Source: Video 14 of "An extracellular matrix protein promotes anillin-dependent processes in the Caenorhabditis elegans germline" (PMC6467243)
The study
The authors work on the germline of living, anaesthetised young adult Caenorhabditis elegans hermaphrodites. They ask what the extracellular matrix protein Hemicentin (HIM-4) and the actomyosin scaffold protein anillin (ANI-1) do in germ cell membranes and cell division, and how the two proteins relate.

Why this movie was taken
It is the double-loss condition in a set that also films control, him-4 and ani-1 single-loss germ cells. The worm carries him-4(e1266), a one-base insertion giving a premature stop, and is fed bacteria to deplete ANI-1 by RNAi. Green is NMY-2::GFP (non-muscle myosin II), used to follow the contractile ring and furrow; red is mCherry::HIS, marking chromosomes and nuclei. Single panel, spinning disk confocal, described in the methods as a single central plane. The printed clock (min:s) runs from -00:20 to 16:30, about 10 s per frame; zero is probably anaphase onset. No scale bar.

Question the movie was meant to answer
How do myosin and the division site behave over time in a dividing germ cell lacking both proteins, and how does this compare with control and single-loss cells?

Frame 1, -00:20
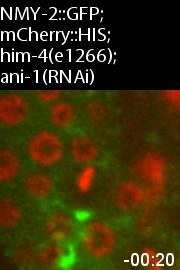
The C. elegans distal gonad holds mitotic germ cells around a shared cytoplasmic core, the rachis, to which each connects through an actomyosin-lined opening. In a dividing cell, anaphase spindle signals normally activate RhoA at the equator. Myosin II (NMY-2) and actin then assemble into a ring that draws the membrane inward between the separating chromosomes. Anillin links that ring to the membrane, RhoA and septins. Hemicentin is secreted and acts from outside the cell: without it mouse blastomeres retract their furrows, and multinucleate worm germ cells have been suggested to arise the same way (PMC3707829). Removing both tests whether germ cells can still place, close and stabilise a furrow.

One germ cell is now in metaphase: its histone-labelled chromosomes form a compact plate seen edge-on, so the spindle should lie across it and the future cleavage plane along it. Neighbouring nuclei are in interphase, with chromatin around a dark centre, probably the nucleolus. Myosin has not formed an equatorial band, as expected before anaphase. It is already concentrated in a patch beside the dividing cell, close to where the plate's plane would meet the cortex, with fainter signal leading to a second patch. These probably mark the rachis lining or the cell's own bridge to it. The filmed control and single-loss cells also have cortical myosin before anaphase, so such a patch need not be a defect, but a single plane cannot identify it.

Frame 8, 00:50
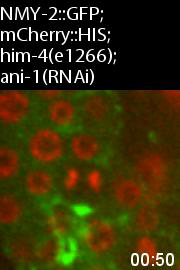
The germ cell has entered anaphase, so chromosome segregation can begin without Hemicentin and with anillin depleted. The plate is intact at 00:00 and splitting by 00:20, which supports zero as anaphase onset. The sister sets are briefly still joined at the side away from the myosin patch, but by 00:50 they are two well-separated, nearly parallel bars, with no lagging chromatin in this plane. Separase has presumably cut cohesin, letting the spindle pull the sisters apart. *C. elegans* chromosomes are holocentric, which helps explain the bar shape.

Falling Cdk1 activity should now permit RhoA activation at the equator, yet myosin shows no clear new equatorial band or furrow, especially on the side opposite the patch. The existing patch lies in line with the gap between the sister sets. It could feed a one-sided furrow, but it predates anaphase, so it is not evidence of ring assembly. Its slightly larger, brighter look at 00:50 may reflect a focus shift, since neighbouring structures change too.

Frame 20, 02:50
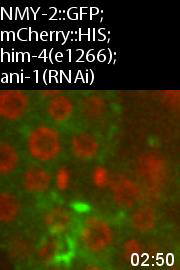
The germ cell has completed most of its chromosome separation, but myosin has not begun to cleave it in this plane. The sister sets move apart quickly until about 01:30, then slow to a creep after about 02:10, ending roughly three-quarters farther apart than at 00:50. This late travel is probably anaphase B, in which midzone sliding or pulling from the cortex lengthens the spindle, so the double loss seems to spare the segregation machinery. Both sets remain compact bars, so nuclei have not yet re-formed.

The wide gap between them shows no myosin band or paired inward tips. The bright patch stays aligned with the spindle middle but neither advances between the sets nor clearly grows, which weakens the idea that it is an active one-sided furrow. In *C. elegans* zygotes, anillin depletion alone still permits ring assembly and ingression (PMC12013513). In the filmed control and him-4 cells, a myosin focus opposite the first is already visible by about 02:00, so here the ring may be delayed, weak or out of plane.

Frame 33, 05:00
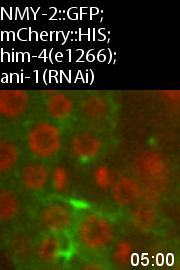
The germ cell now appears to be building the other side of its division site. A small NMY-2 focus emerges on the cortex opposite the bright patch, faint at about 04:00 and distinct from 04:20 to 05:00. Both lie close to the plane midway between the sister chromosome sets, as expected where an optical section cuts a contractile ring twice. Equatorial RhoA signalling is probably recruiting myosin despite the double loss, though a focus in the neighbouring cell's cortex is possible. This makes my earlier doubt about the patch too strong: it may be pre-existing myosin incorporated into a very lopsided ring.

Closure is not yet evident, since the two foci remain wide apart. The patch shifts only slightly inward, while fainter myosin extends from it along the cell's boundary, perhaps through cortical flow or a membrane coming into focus. The sister sets creep a little farther apart and remain condensed bars, consistent with late anaphase.

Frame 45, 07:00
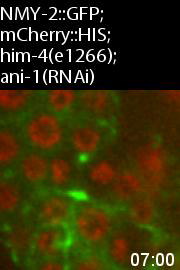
The germ cell is now cleaving, slowly and unevenly. The NMY-2 focus opposite the bright patch brightens and moves inward, pulling away from the neighbouring nucleus it had almost touched. Allowing for tissue drift, it covers nearly all the ground while the patch hardly moves, and the gap between them narrows by nearly a fifth, faster after 06:00. This supports the two as cuts through one contractile ring and makes a focus in the neighbour's cortex less likely.

Myosin sliding actin filaments probably supplies the force, so ring assembly and early ingression can proceed in this double-loss cell, although RNAi may leave some ANI-1. The patch side is probably held by its connection to the rachis-like myosin network, leaving the opposite membrane to move more.

The sister sets creep about another tenth apart, mostly before 06:00, then turn broader, rounder and dimmer, one ahead of the other. Chromatin is probably decondensing in telophase as nuclei re-form, though tilt could contribute, so nuclear exit from mitosis is running ahead of furrow closure.

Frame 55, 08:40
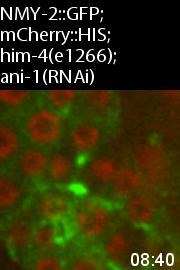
The germ cell keeps closing its ring at a steady, slow pace, so NMY-2 can sustain contraction here with Hemicentin lost and ANI-1 depleted. The gap between the two NMY-2 foci narrows by about another fifth, without a pause or retreat. Relative to nearby nuclei, the smaller focus still makes most of the inward movement, while the patch on the rachis-like side advances less. In *C. elegans* zygotes, asymmetric ingression depends on anillin and septins. The asymmetry here therefore probably comes from one-sided anchorage, or from residual ANI-1.

The patch becomes shorter and thicker, and the smaller focus brightens and stretches away from the furrow. This fits myosin crowding together as the ring shrinks, possibly with some trailing along the ingressing membrane, though a late focus shift may contribute.

The sister nuclei stop separating and become rounder and dimmer, consistent with continued chromatin decondensation. Cytokinesis remains incomplete well into nuclear exit from mitosis.

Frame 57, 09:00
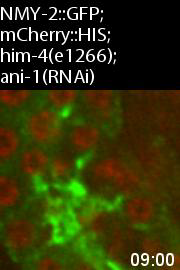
The dividing germ cell's bright NMY-2 patch now appears joined to a branching myosin network, which most likely lines the rachis and the germ cells' openings onto it. Strands run from the patch to both sides and into a meshwork enclosing small dark gaps. The network brightens within 20 s while nearby nuclei blur or disappear and a distant myosin focus also brightens, so a focus shift is more likely than sudden recruitment. This supports the earlier idea that the patch side of the ring is anchored to the rachis. It also suggests that a substantial myosin lining persists without Hemicentin and with ANI-1 depleted, though its normality cannot be judged here.

The two ring foci come somewhat closer, mainly through the smaller one, whose tail probably follows the ingressing membrane. Because a section nearer a ring's edge also brings its two cuts together, this cannot be read as faster closure. The dimmer sister nuclei likewise say little about decondensation.

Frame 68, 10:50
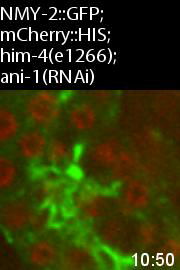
The dividing germ cell has brought the two sides of its ring almost together: NMY-2 now bridges the gap between the two foci. A faint thread is visible by 09:10, just after the apparent focus shift, and strengthens from about 10:00, while the smaller focus lengthens toward the patch and loses its oblique outer tail. Relative to nearby nuclei, the patch stays nearly still, so closure remains one-sided, toward the rachis-like network. The foci's bright centres come about another fifth closer, but at a slower pace than before, so the gap closes partly by ingression and partly by filling with myosin.

The contracting ring is probably compacting NMY-2 around a narrow remaining opening, with the stretched portion lying along the ingressed membrane. A section grazing the ring's edge could also join the foci, so complete closure or sealing is not established. The sister nuclei remain apart on either side, with no sign of furrow regression. The shared upward shift near 10:50 is tissue movement. Myosin in the rachis-like network persists, still joined to the patch.

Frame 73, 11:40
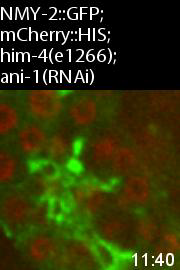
The germ cell's ring has almost stopped changing shape: NMY-2 still forms two bright masses joined by a short bridge. Once the whole-tissue movement is discounted, the large patch stays in place beside the rachis-like network and the smaller mass comes only slightly closer. Closure has therefore slowed to a near plateau, with no regression. The ring is probably near its minimum diameter here, where packed myosin and a compressed midzone would limit further constriction. A stall from weak membrane anchoring without ANI-1 is also possible, and neither sealing nor abscission can be judged in this plane.

The rachis-like network remodels more visibly. A short myosin bar at the edge of its meshwork shortens into a compact spot by 11:30, and a small dark gap beside the patch becomes better outlined. These may be local actomyosin contraction and germ cell openings, though slight focus drift could contribute. The sister nuclei remain apart and faint.

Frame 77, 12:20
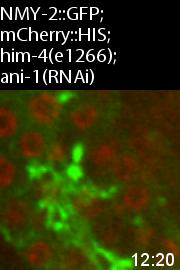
The germ cell holds its nearly closed ring without visible regression. Once the tissue's shared drift is discounted, the two NMY-2 masses stay almost the same distance apart. The bridge between them thickens slightly as the outer mass becomes fuller, probably because myosin is still compacting around a small opening or along the new cell boundary. A furrow that had lost its hold on the membrane would be expected to slip back. The double loss has therefore not destabilised this one so far, although residual ANI-1 may help and abscission remains unresolved.

The rachis-like network continues to remodel. The dark gap beside the patch shrinks and loses its rim, while myosin along one wall of a gap deeper in the meshwork condenses into a short bar near the compact spot. Local actomyosin contraction could produce both, but several neighbouring nuclei sharpen by 12:20, so a small focus change may contribute. The sister nuclei remain small and faint on either side of the furrow, with no clear interphase-like chromatin ring yet.

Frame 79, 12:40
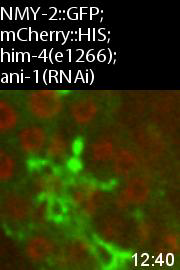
The germ cell keeps its nearly closed ring in a stable state. Both NMY-2 masses ride the tissue's shared drift together, with their spacing and bridge essentially unchanged. This extends the plateau by another 20 s, so the furrow shows no sign of regressing despite the double loss, but sealing of the membrane still cannot be judged. The sister nuclei stay on opposite sides. The one farther from the meshwork looks a little broader and more diffuse, consistent with continuing decondensation, though its signal is too weak to be sure.

Myosin remodels mainly in the rachis-like network. The bar along one wall of the deeper gap shortens to a focus, the compact spot at its base spreads, and the angular gap becomes a rounder, more continuous ring. Local actomyosin tension probably rounds the rim of a germ cell opening seen face-on, although a small focus change could give a similar outline. The gap itself does not clearly shrink, so this is reshaping, not closure.

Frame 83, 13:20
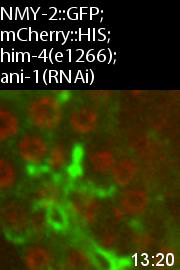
The germ cell is consolidating its nearly closed division site. Myosin fills the narrow waist between the two NMY-2 masses until they form an almost continuous short bar, and their bright centres draw slightly closer. The filling is gradual, starting by 12:50 and about half done by 13:00. The ring is probably still compacting around a very small opening, or its myosin is spreading along the new boundary. Either way, the furrow has held for another 40 s without regressing. The sister nuclei stay apart on either side.

In the rachis-like network, the germ cell opening stays open: its dark interior lengthens into a clearer oval, while the focus on one wall spreads into an even rim. This supports reshaping over closure, but weakens my suggestion that tension was rounding it. The network probably redistributes myosin as its branches pull on the rim. Meanwhile the side strands dim and become patchier; because some neighbouring nuclei sharpen at the same time, a slight focus change may contribute.

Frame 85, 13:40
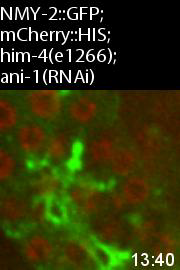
The germ cell holds its compact division site. The two NMY-2 masses remain one pin-shaped bar with a filled waist, perhaps marginally shorter, and the sister nuclei stay faint on either side. This fits a nearly spent ring whose myosin is packed around a very small opening or along the new boundary, but sealing remains unproven. The nuclei drift farther than myosin across the whole field, probably because the channels were taken at slightly different times, so this is not the furrow sliding toward the rachis.

The rachis-like network again changes more than the division site. The rim of the germ cell opening turns angular and uneven, with its base bright and its upper edge less distinct, while its dark interior keeps about the same size. Myosin is therefore being redistributed around the rim without closing the opening, probably as linked actomyosin strands pull unequally on it. A small focus change may contribute, since one nearby nucleus loses its dark centre.

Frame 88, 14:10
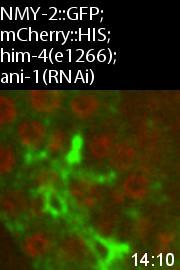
The germ cell maintains its nearly closed division site while the tissue carries it along. The waist between the two NMY-2 masses fills a little more, making the pin shape a more even bar by 14:10, and the bar shortens slightly. Since 12:20 its length has fallen by roughly a seventh, so the ring has not quite stalled and there is no regression. Myosin is probably still compacting around a very small opening or evening out along the new boundary, and sealing remains unproven. The sister nuclei stay faint on either side.

The germ cell opening in the rachis-like network lengthens a little while keeping its width, and its rim thins into straighter walls with a bright base. It therefore continues to be reshaped, not closed, as expected if linked actomyosin strands pull on it unequally. Myosin between this meshwork and the patch also narrows toward a small junction, and its link to the patch looks weaker at 14:10. The anchorage may be thinning, but a slight focus change could do the same.

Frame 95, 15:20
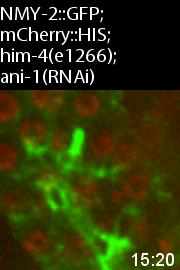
The germ cell's two NMY-2 masses have merged into one smooth rod. The waist evens out by about 15:00, and the broad patch end loses some of its bulge while the rod's overall length barely changes. Myosin is therefore redistributing, not drawing the ring's two sides visibly closer, probably as the spent ring settles around a very small opening or along the new boundary. The faint sister nuclei stay on opposite sides, so the furrow holds for another 70 s, though sealing remains unproven. The patch end still has a faint link to a myosin junction, which broadens by 15:20, so my suggestion that the anchorage was thinning gains little support.

In the rachis-like network, the germ cell opening stretches into a longer, slanted oval of similar width and stays open. Myosin fades from part of its base, leaving mainly two side walls, while the strand beside the junction breaks into patches. Uneven actomyosin tension is probably still reshaping the lining, but a neighbouring nucleus blurs by 15:20, so part of this fading may be a focus shift.

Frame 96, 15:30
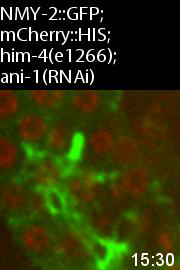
The germ cell keeps its division site intact: the NMY-2 rod retains its length and smooth outline as all the myosin in the field shifts together. Nuclei shift the opposite way across the tissue, again probably because the channels were captured at different times, so the furrow is not sliding toward the rachis. The sister nuclei remain on opposite sides, and the one farther from the meshwork looks rounder, with a hint of a darker centre. This suits nuclear re-formation, but neighbouring nuclei sharpen too, so focus may explain it.

Myosin now runs more continuously from the rod's patch end to the junction, further weakening my suggestion that this anchorage was thinning. In the rachis-like network, the germ cell opening stays a slanted oval, slightly smaller, with a dimmer side wall and a more even rim. Over 10 s, tension fluctuation or focus drift could do this, so it is not evidence of closure.

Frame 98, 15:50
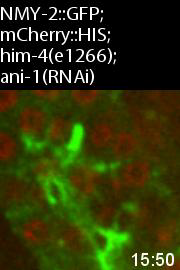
The germ cell continues to hold its nearly closed division site. The NMY-2 rod keeps its length and smooth outline while riding the tissue's drift, and the faint sister nuclei stay on opposite sides. With no regression for another 20 s, the remaining myosin is probably held at a very small opening or along the new boundary, though sealing remains unproven. The sister nucleus farther from the meshwork loses its darker centre at 15:40 and regains a hint of it by 15:50, so this is too variable to mark progress in nuclear re-formation.

The rod's patch end now runs into the rachis-like network as a narrower, better-defined strand. The physical link therefore probably persists, with myosin redistributing along it under tension. The germ cell opening stays open, but its rim becomes uneven: myosin concentrates at the base of one wall and thins at the base of the other. Uneven contraction could do this, but a neighbouring nucleus sharpens, so slight focus drift may contribute.

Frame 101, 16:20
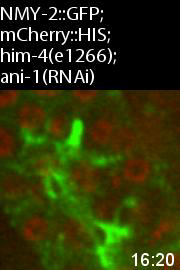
The germ cell still holds its division site closed down to a compact NMY-2 rod, which keeps its length while drifting with the tissue. The faint sister nuclei remain on opposite sides. The rod has hardly shortened for about two minutes and shows no regression, so this furrow appears stable despite the double loss, although residual ANI-1 may help and sealing remains unproven.

Myosin linking the rod to the rachis-like network loses its narrow outline by 16:10 and becomes a broader, patchy mesh, while the rod's end looks blunter. The link persists, but its definition fluctuates too much to support my suggestion of redistribution under tension. The germ cell opening also stays open: myosin becomes more prominent on its upper wall from 16:00, then weaker at its base by 16:20. Actomyosin is probably still turning over unevenly around the rim, but one nearby nucleus fades as another sharpens, so a slight focus or tilt change may contribute.

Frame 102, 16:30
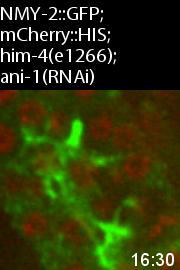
The germ cell ends the recording with its division site still held as a compact NMY-2 rod. Over these 10 s the rod barely changes length, its patch end still meets the rachis-like network, and the faint sister nuclei stay on opposite sides. Nuclei shift across the field while myosin hardly moves, again probably because the channels were captured at different times, so the furrow is not sliding.

Myosin in the network now links the rod's junction more continuously to the side strand, and the focus on the germ cell opening's upper wall becomes more compact while the opening stays open. Both changes are within the usual flicker.

In this cell, then, segregation, ring assembly and slow, one-sided closure all occurred despite the double loss, with no regression seen. Residual ANI-1 may have helped, and sealing or later regression remains unknown. The waist between the foci reached half their brightness at about 10:30 here, against about 05:00 in the filmed control cell, 12:30 with him-4 loss and 13:10 with ANI-1 depletion. Closure was thus late, but no later than in either single-loss cell, with only one cell measured for each.

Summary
*C. elegans* germ cells divide while connected to a shared core, the rachis. The spindle directs myosin II to the equator, where it builds a ring that draws in the membrane. Here, with Hemicentin lost and ANI-1 depleted, a metaphase cell (-00:20) began separating its chromosomes by 00:20, and the sister sets had moved well apart by 02:50. A bright NMY-2 patch near the probable rachis lining predated anaphase. An opposite focus became distinct only at 04:20–05:00, and the two then behaved as cuts through one lopsided ring. The outer focus made most of the inward movement between 05:00 and 08:40. Chromatin was already rounding and dimming by 07:00. Myosin bridged the gap from about 09:10 to 10:50, although a focus shift near 09:00 probably contributed. The bridged structure then shortened slowly until about 14:10 and held. The two masses merged into a rod by about 15:00 and remained between the sister nuclei at 16:30, beside a persistent, changing myosin network.

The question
In this cell, myosin appears at both sides of the division plane (04:20–05:00), the sides approach (08:40), and a bridged, then rod-shaped structure persists (12:20, 15:20, 16:30) without visible regression. The double loss therefore did not prevent furrow placement or substantial ingression here. From end to end, the structure shortens by about a quarter between 08:40 and 16:30. Full closure is not shown: a grazing cut through an open ring remains possible.

The companion movies give a comparison, one cell each. A focus opposite the first was visible by about 02:00 in the control and him-4 cells. The waist between the foci reached half their brightness at about 05:00 in the control, 10:30 here, 12:30 in him-4 and 13:10 in ani-1(RNAi). So the double-loss cell was about twice as slow as the control, but no slower than either single loss. That gives no sign of an additive delay and would fit a shared pathway, but one cell per condition, unknown residual ANI-1 and the focus shift here leave this tentative. The control and him-4 cells also end with a myosin bar between the sister nuclei, so the rod alone is not a double-loss defect.

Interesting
1. *The outer side moves most while the rachis-like side stays nearly still (05:00–10:50).* Pre-existing myosin may anchor the ring. A proposed model has the germ cell furrow closing toward the rachis, so that both daughters keep an opening onto it (PMC9669650). In zygotes, ANI-1 depletion makes ingression symmetric (PMC12013513), so asymmetry here points to anchorage or residual ANI-1. I am fairly confident of the asymmetry, less of the cause. Three-dimensional imaging with membrane and rachis markers, plus laser cutting of the anchorage, would test it.

2. *The myosin rod persists (15:00–16:30).* It could be an incompletely closed ring, or myosin retained along the new boundary or at a stable bridge; germ cells are thought to divide without abscission (PMC9669650). I am confident it persists, but not of its identity. Z-stacks with membrane and midbody markers, longer filming and cytoplasmic photoactivation in one daughter would separate these possibilities.

3. *A probable germ cell opening changes shape without closing (12:40–16:30).* It goes from rounded to a longer, slanted oval. Its myosin rim may respond to fluctuating tension. Confidence is low to moderate because focus varies. Volumetric imaging with a membrane marker, laser cuts to the rim and acute NMY-2 inactivation would test this.

